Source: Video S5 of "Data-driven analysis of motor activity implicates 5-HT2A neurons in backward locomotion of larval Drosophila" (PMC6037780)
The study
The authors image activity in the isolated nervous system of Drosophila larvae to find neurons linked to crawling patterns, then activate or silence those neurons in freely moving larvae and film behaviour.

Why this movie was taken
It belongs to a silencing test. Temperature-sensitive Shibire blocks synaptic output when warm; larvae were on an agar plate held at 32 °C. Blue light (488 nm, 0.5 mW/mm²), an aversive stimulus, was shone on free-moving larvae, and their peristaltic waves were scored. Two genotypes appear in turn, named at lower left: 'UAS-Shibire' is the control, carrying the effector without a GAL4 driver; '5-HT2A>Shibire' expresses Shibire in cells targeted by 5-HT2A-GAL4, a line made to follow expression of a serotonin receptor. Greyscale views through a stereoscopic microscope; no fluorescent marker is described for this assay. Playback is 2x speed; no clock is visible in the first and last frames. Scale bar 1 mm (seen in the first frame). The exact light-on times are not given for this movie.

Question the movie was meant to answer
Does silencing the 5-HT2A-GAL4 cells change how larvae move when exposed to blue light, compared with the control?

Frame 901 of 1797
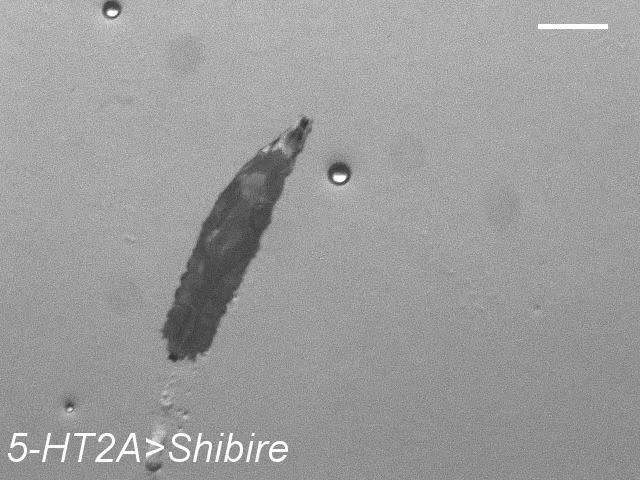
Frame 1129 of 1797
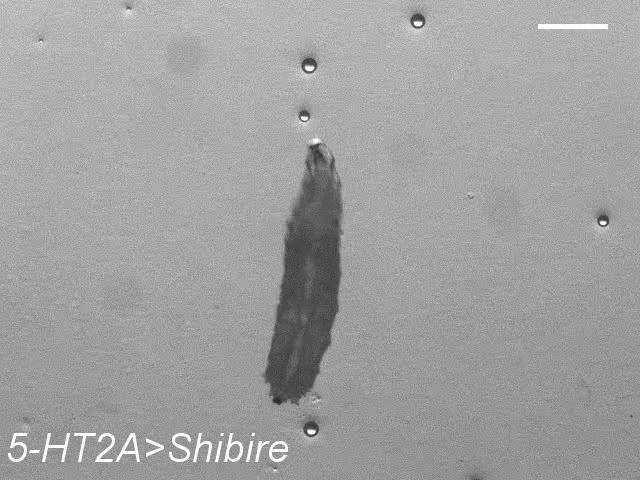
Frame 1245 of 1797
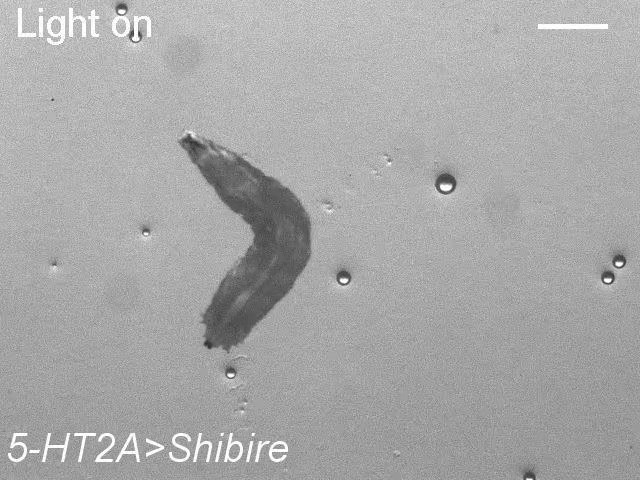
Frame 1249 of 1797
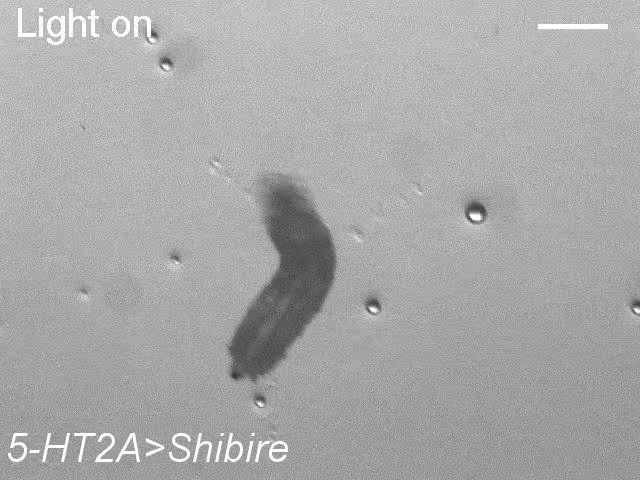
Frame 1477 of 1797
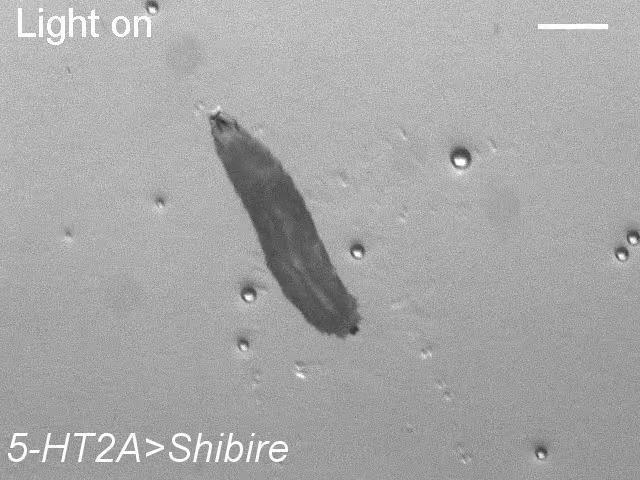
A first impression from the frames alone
Blue light stops forward travel in the silenced larva, but no retreat follows. Light-on was at about 312 for the control and about 1212 for the silenced larva. The control made both backward tail steps 37-76 frames after light-on (349-358 and 382-388, about 0.8 mm each). At matching delays, the silenced larva's tail stays beside the same agar droplet (frames 1232, 1245, 1249) and has mainly shifted sideways by 1283, while the head swings widely. Forward propulsion therefore pauses without being replaced by backing. Inference: stopping forward waves and launching backward waves may be separable steps, with output from 5-HT2A-GAL4 cells needed mainly for the second. Individual variation could explain it equally well, because there is one larva per genotype.

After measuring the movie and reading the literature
Silenced larva stops in light without full backing
When blue light came on, one fly larva with silenced serotonin-receptor-line neurons broke off a forward step, slipped back about a third of a millimetre, then swept its head for several seconds without a full retreat, while two of three unsilenced control larvae backed up twice and one did not back up at all.

First, what cannot be claimed. There is one silenced larva and no other movie of its genotype, so a cause cannot be tested here; scoring stop, head cast and backing latencies in many larvae cannot be done with these files.

A larva meeting sudden blue light usually stops, sweeps its head and turns; sometimes it crawls backward. The first reader saw that the control here backs twice after light-on while the 5-HT2A>Shibire larva stops and sweeps, and proposed that these cells serve backing but not stopping.

The contrast is real but was drawn too cleanly. The control's tail rests, then re-covers its own track marks in two rearward steps of about 0.8 mm. The silenced larva's tail did not simply stay beside the droplet. Measured against that droplet it first went forward from 9 to 48 px after light-on, then back to 23 px, a rearward movement of 0.36 mm (0.40 mm by axial tracking). The trunk moved back too and the head withdrew. I found no similar reversal in about 20 s of crawling before light, though some frames were poorly registered. The tail then holds nearly still from about 1231 to 1285 while the head sweeps, and forward travel resumes. So light cut short a forward step, which was partly undone, with no net retreat. Passive relaxation and a failed backward wave both fit.

Unsilenced larvae vary. The trh-GAL4 control of Video S6 stops and sweeps with no rearward step, confirmed against a plate speck; but the Video S7 control pauses and then backs twice, by 0.49 and 0.39 mm. Thus 2 of 3 unsilenced controls back and 1 of 3 does not. The silenced larva's slip is about as large as the S7 control's second step, which speaks against 'no retreat' as a sharp difference. The S7 receptor mutant only drifts about 0.25 mm in its first 56 lit frames. The trh>Shibire larva could not be scored.

The paper reports and plots the loss of backing in this genotype, with zero-wave controls and one silenced larva at five waves. Neither Fig. 7 nor Fig. 6, nor the passages and supplement read, scores stopping, head casts or aborted forward waves. The general idea is established: MDN halts forward crawling and launches backing by separate paths, with pausing without backing proposed for pause-turns, and MDN silencing during AMB activation cuts backing but leaves bending. Light-evoked stopping and head-casting is ordinary larval behaviour.

Verdict: observation partly confirmed, mechanism undecided, interest low.

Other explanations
(1) First reader: silencing specifically removes backward-wave launch and spares stopping. About 25% (can hold for the genotype while this larva stays uninformative). For: fewer backward waves in Fig. 7a; this larva still stops. Against: a non-backing unsilenced control (1 of 3); one larva; no 5-HT2A-GAL4-only group in Fig. 7a; stop and head-cast latency not scored by genotype. The required test (many larvae, each latency scored) cannot be run on these files.
(2) The silenced larva did start a small or failed backward wave: about 30%. For: trunk and tail move rearward and the head withdraws 0.7-1.1 s after light-on; 0.36-0.40 mm is close to the S7 control's second rearward step (0.39 mm). Against: it follows an unfinished forward lift and leaves the tail ahead of its 1213 position, so passive return of an aborted forward wave fits as well. Head-to-tail order is not resolved at 3-frame sampling.
(3) Wave phase at light-on: the silenced larva was starting a forward step, the control finishing one. Possible; untestable with one larva each.
(4) Stage or registration artefact for the silenced tail: below 2%; direct droplet distances agree.
(5) Larval size, illumination and surface droplets differ between halves: possible contributor.
Rivals overlap, so the figures do not sum to 100%.

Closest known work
PMC6037780 (source, opened): same assay, same genotype, same loss of backing; stopping not scored.
PMC6097840 (opened), nearest for the mechanism: MDN neurons use Pair1 to halt forward crawling and A18b to launch backing; Pair1 activation halts without backing, and Pair1 pausing not followed by backing is proposed for pause-turns. Same separable-step idea, with circuit evidence; different cells and stimulus.
PMC7605633 (opened): blue-light backing via AMB-MDN; silencing MDN during AMB activation cut backing but not bending or forward locomotion. Same dissociation; different cells.
PMC2711092 (opened): light raises pausing and head swinging; silencing serotonergic neurons increases the light response. No backing measure in the passages read.
PMC5507455 (opened): light avoidance as stop, head casts, turn in larvae.
Left as possibly new: only the partial reversal of a forward step within about 1 s of light-on in one larva; I did not run a search dedicated to aborted waves.

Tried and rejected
Control-half registration was weak (0.1-0.2), so steps were checked by eye on track marks. Corner-based tail tracking jumped; geodesic tail tips replaced it. The axial trace after about 1437 is invalid, head and tail swap when the larva curls. Rearward 1.2 mm at 1021 rejected as registration failure. My first S6/S7 traces did not remove stage motion; the two controls were redone against plate specks. That confirmed the S6 control but showed the S7 control backs twice, not once. S7 5-HT2A mutant against debris: rearward drift of about 16-20 px (0.25 mm) over 1217-1273, tracking lost afterwards. S6 trh>Shibire: no usable landmark; its image-frame trace shows an apparent rearward shift of tail, trunk and head early in light, which could be stage motion or backing, so it is counted for neither side.

